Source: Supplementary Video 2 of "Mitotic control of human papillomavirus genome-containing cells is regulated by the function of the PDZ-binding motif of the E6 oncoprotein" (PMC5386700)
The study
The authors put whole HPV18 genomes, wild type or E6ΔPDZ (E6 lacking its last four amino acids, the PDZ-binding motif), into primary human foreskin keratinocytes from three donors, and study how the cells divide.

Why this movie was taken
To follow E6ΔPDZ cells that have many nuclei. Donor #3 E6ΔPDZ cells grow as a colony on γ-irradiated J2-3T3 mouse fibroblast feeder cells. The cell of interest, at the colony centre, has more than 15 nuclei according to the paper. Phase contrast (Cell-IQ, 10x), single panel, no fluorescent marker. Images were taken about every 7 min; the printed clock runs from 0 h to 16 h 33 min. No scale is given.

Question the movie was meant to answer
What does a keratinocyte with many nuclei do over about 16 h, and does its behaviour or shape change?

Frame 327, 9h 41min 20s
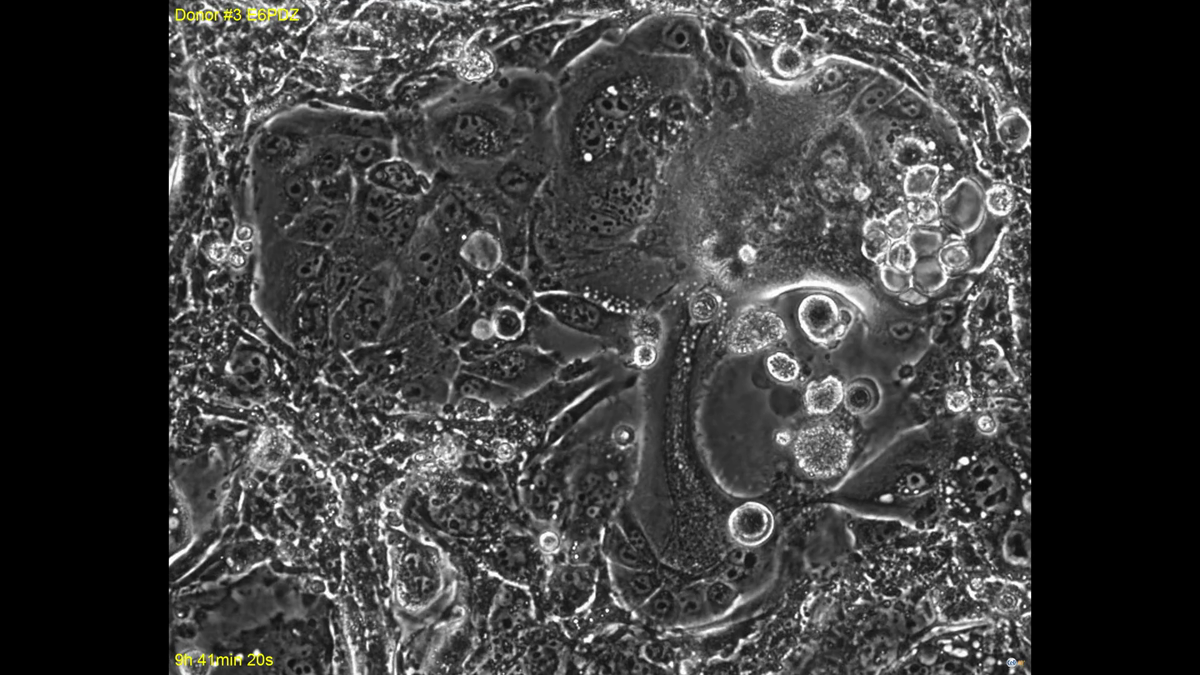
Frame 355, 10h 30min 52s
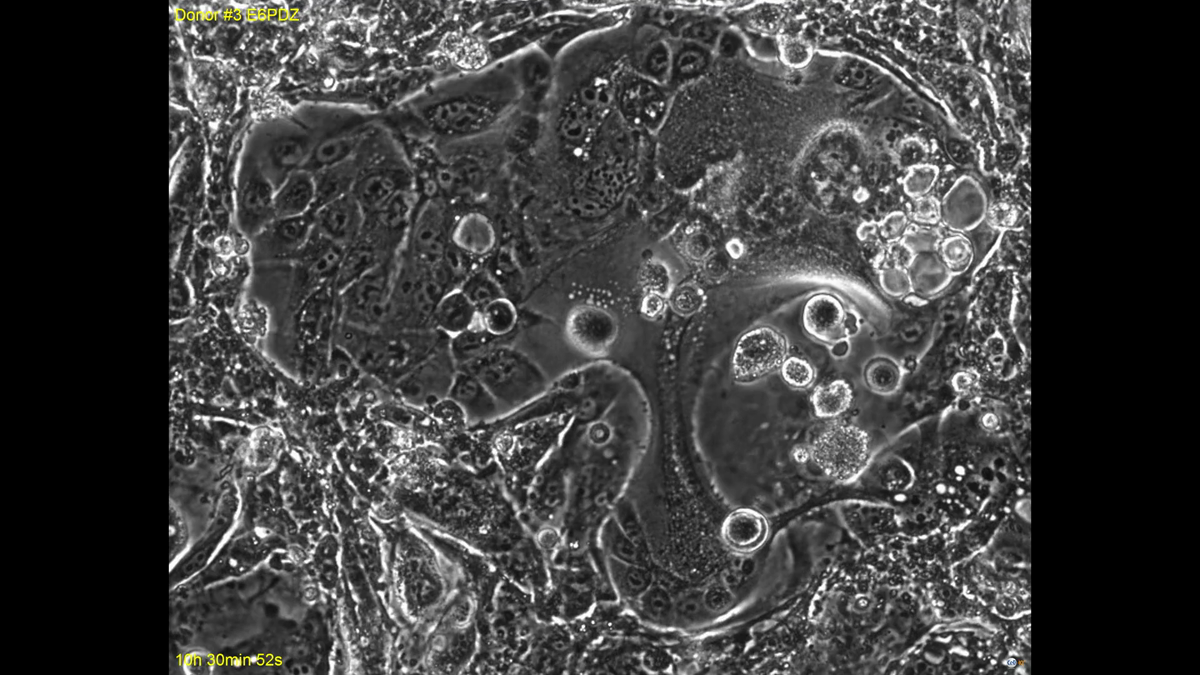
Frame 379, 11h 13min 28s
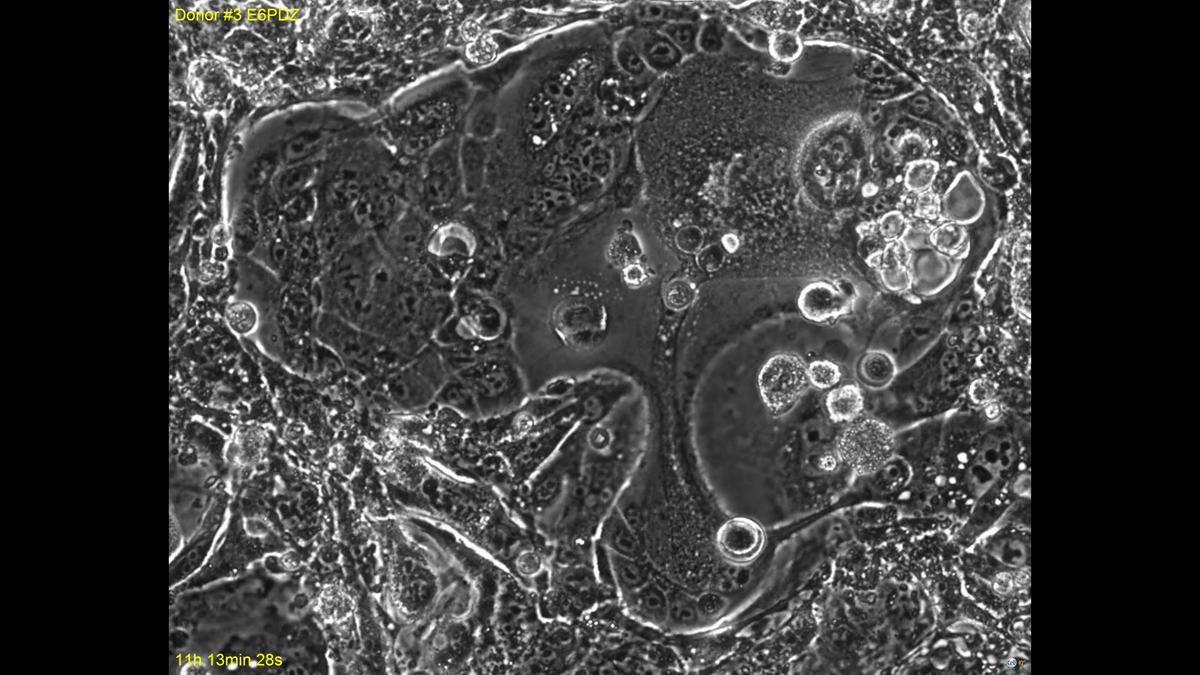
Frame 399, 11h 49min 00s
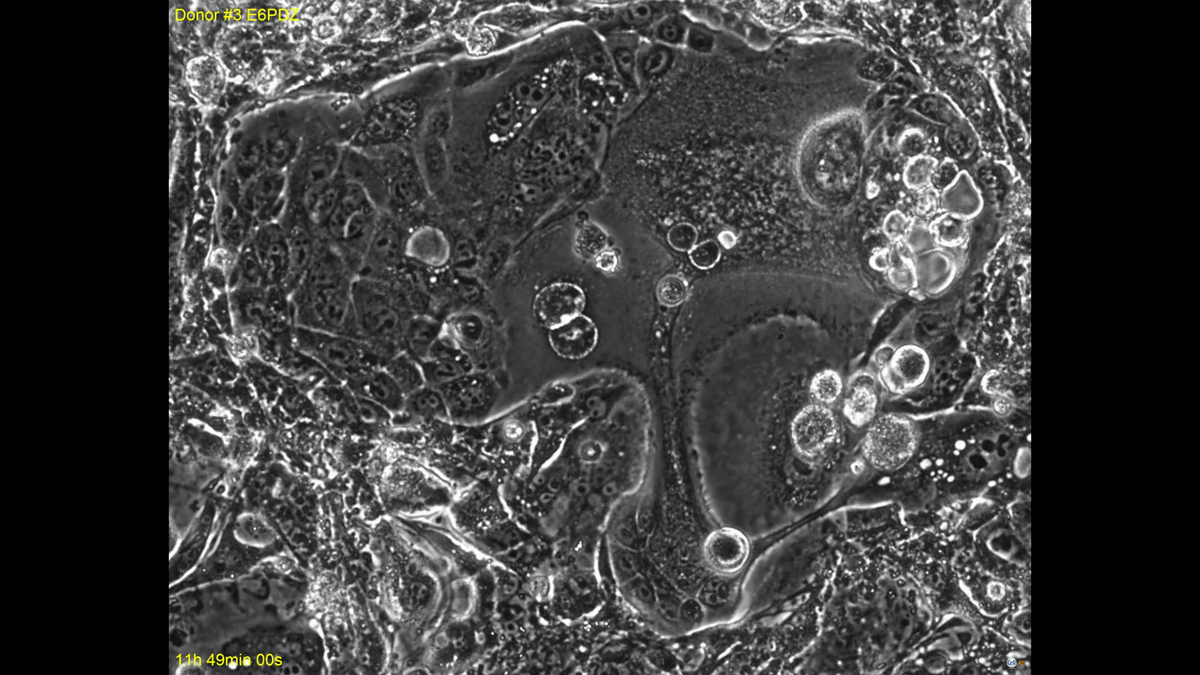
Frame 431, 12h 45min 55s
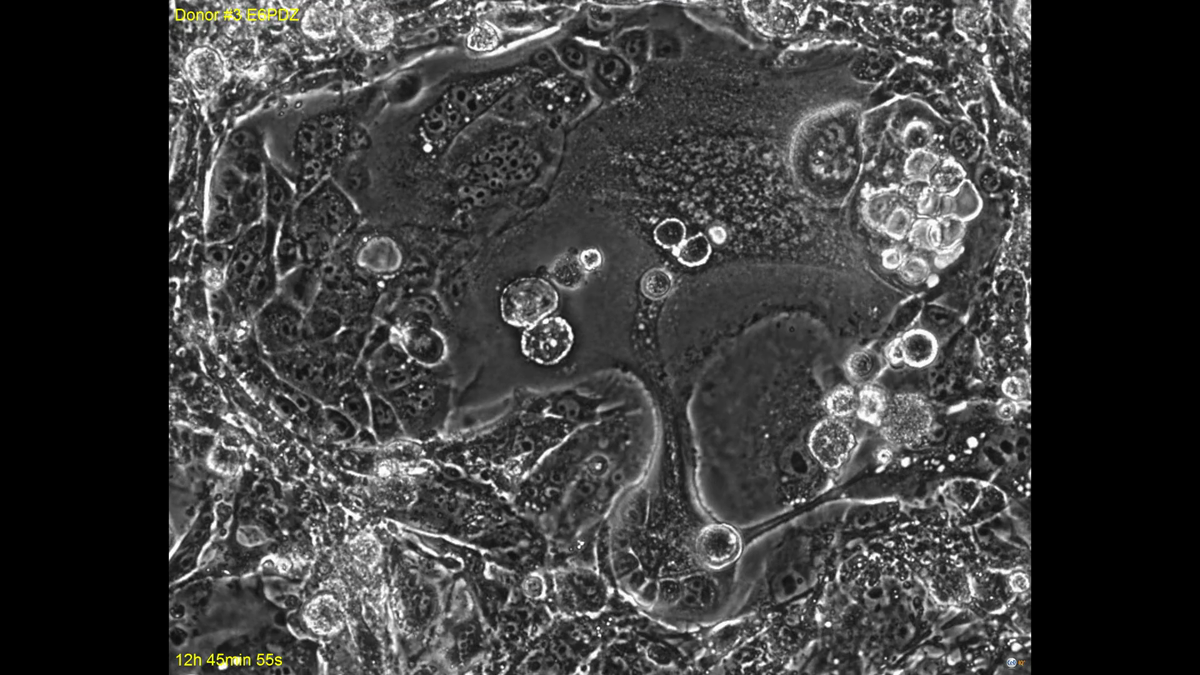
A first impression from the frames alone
A flat, living giant cell shows no clear nuclei or nucleoli for about seven hours after probable mitotic exit. Seen: before 5h47 the flat cell showed many nuclei with dark nucleoli. It is flat again by about 11h13, yet no comparable nuclei return by 16h33, although nucleoli are sharp in the adjacent multinucleate neighbour. Established: daughters usually rebuild envelopes and nucleoli within an hour or so of mitosis, and slipped cells usually form micronuclei. Inference: the chromosomes may be scattered into many small nuclei without visible nucleoli, the envelopes may have failed to form, or the cell may be in a hybrid state with interphase adhesion but incomplete nuclear exit. Slow death with nuclear dissolution is also possible, although the cell spreads and pushes its border outward. This goes beyond 'failed cytokinesis', because it separates recovery of cell shape from recovery of nuclei.

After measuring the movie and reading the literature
Giant cell shows no nuclei after failed division
In one movie, one giant skin cell with many nuclei lost them all as it tried to divide, rounded up and flattened again without visible nuclei for over six hours, while the granules in its core grew unusually still; whether it was dying or still alive was not tested.

This report rests on one giant cell, with no DNA, lamina or viability marker. What can be said is what phase contrast shows.

The giant keratinocyte begins flat, with many pale nuclei and dark nucleoli. Near 6h the nucleoli vanish almost together: in 3 of 4 quadrants within about 14 minutes, and by half in the fourth. Chromosome-like clumps follow and the cell pulls in. The paper itself says this cell attempts mitosis.

By about 10h-10h30 the cell is flat again. Until 16h33 no nuclei of the earlier kind are seen. The nucleolus detector scores 8.9-11.4 before and 0.6-3.9 after. It is not specific, since mitotic clumps score up to 5.6, so the close views carry weight: they show coarse granules only. Defocus is unlikely. The observation is confirmed, for a little over six hours.

The adjacent neighbour is a useful control. It was multinucleate and passed through mitosis in the same field: nuclei gone by frame 162, a plate at 178-206, nucleolar dots by 242-254, and a sharp cluster of small bodies by 282-302. So nuclei returned in 1 of 1 neighbour and 0 of 1 giant cell. They also returned in the WT abnormal mitosis.

The claim that the giant is living and pushing outward is weaker. The core's patch match over 28 minutes rose from 0.69-0.73 before mitosis to 0.90 late, and one edge advanced until about frame 390 and then went back. These favour shutdown or slow death, but evidence also runs the other way. The core became coarser, which can raise the match. The reference regions (0.47-0.63) were already below the interphase core. The giant's own top lamella kept changing. The apoptotic-looking clump was not still, and a round inclusion was still from the start. Stillness is therefore suggestive, not a test of death. Whether the cell left mitosis at all is also untested.

Keratinocytes with failed mitosis are known to slip and differentiate, or to die when slippage is blocked (PMC7370216). Cornifying keratinocytes stop vesicle movement, flatten and leak DNA (PMC7099034), though in a different order. Against that background this is one new case of a known kind. The outcome is not described in the passages, Figures 1-2 or supplement of the source paper that I opened. Labels for DNA, lamin and viability in several such cells would settle it.

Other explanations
1) Living cell that left mitosis with chromosomes in many tiny nuclei lacking visible nucleoli: about 25%. For: scattered clumps; the neighbour rebuilt very small bodies. Against: those showed nucleoli; core stillness. Untested: DNA.
2) Ordinary small nuclei hidden under coarse granules: about 14%. For: dense granules over the centre; the detector is imperfect there. Against: none on the thinner flanks; nuclei were plain before mitosis. Untested: DNA.
3) Living hybrid with interphase adhesion but no nuclear envelopes: about 5%. For: it spread until about frame 390. Against: stiller core and later retreat. Untested: lamina, cyclin B1.
4) Focus, encoding or cell-identity error: about 1%. Sharp neighbours and moving surroundings argue against it; the cell was followed through sampled frames.

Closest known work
Nearest opened: PMC7370216 (passages). Same: keratinocytes whose division fails slip and differentiate as polyploid or multinucleate cells, or go to apoptosis if slippage is blocked by CDC20 loss. Different: genetic block or drugs; no giant multinucleate cell reflattening without visible nuclei.
PMC7099034 (passages). Same elements: vesicle arrest, flattening, nuclear DNA loss in cornifying human keratinocytes. Different: no mitosis; arrest comes minutes before the shape change, whereas here stillness follows flattening.
PMC5386700 (source; passages, Figures 1-2 and supplement opened): same movie, mitotic attempt only.
Search abstracts only, not opened: PMC11379398 (failed nuclear reassembly in Drosophila triggers apoptosis and p53 safeguards); PMC13672370 (slippage gives unstable nuclei); PMC9957731 (polyploid giant cancer cells).
Left as new: the described outcome of this one cell and its contrast with one neighbour.

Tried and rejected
First dark-patch measure could not separate nucleoli from granule gaps; replaced in a check, still not specific against mitotic clumps. Fixed-box motion test replaced by drift-tolerant patches with four reference regions; texture contrast was not matched between periods, so part of the stillness may be texture. The apoptotic-looking clump as a death control failed (not still), and a round inclusion was still from the start. Rejected: sustained outward border pushing, focus loss, frozen encoding. Literature searches on nuclear reassembly, syncytia and mitotic death gave no closer match. A check failed on a missing module.

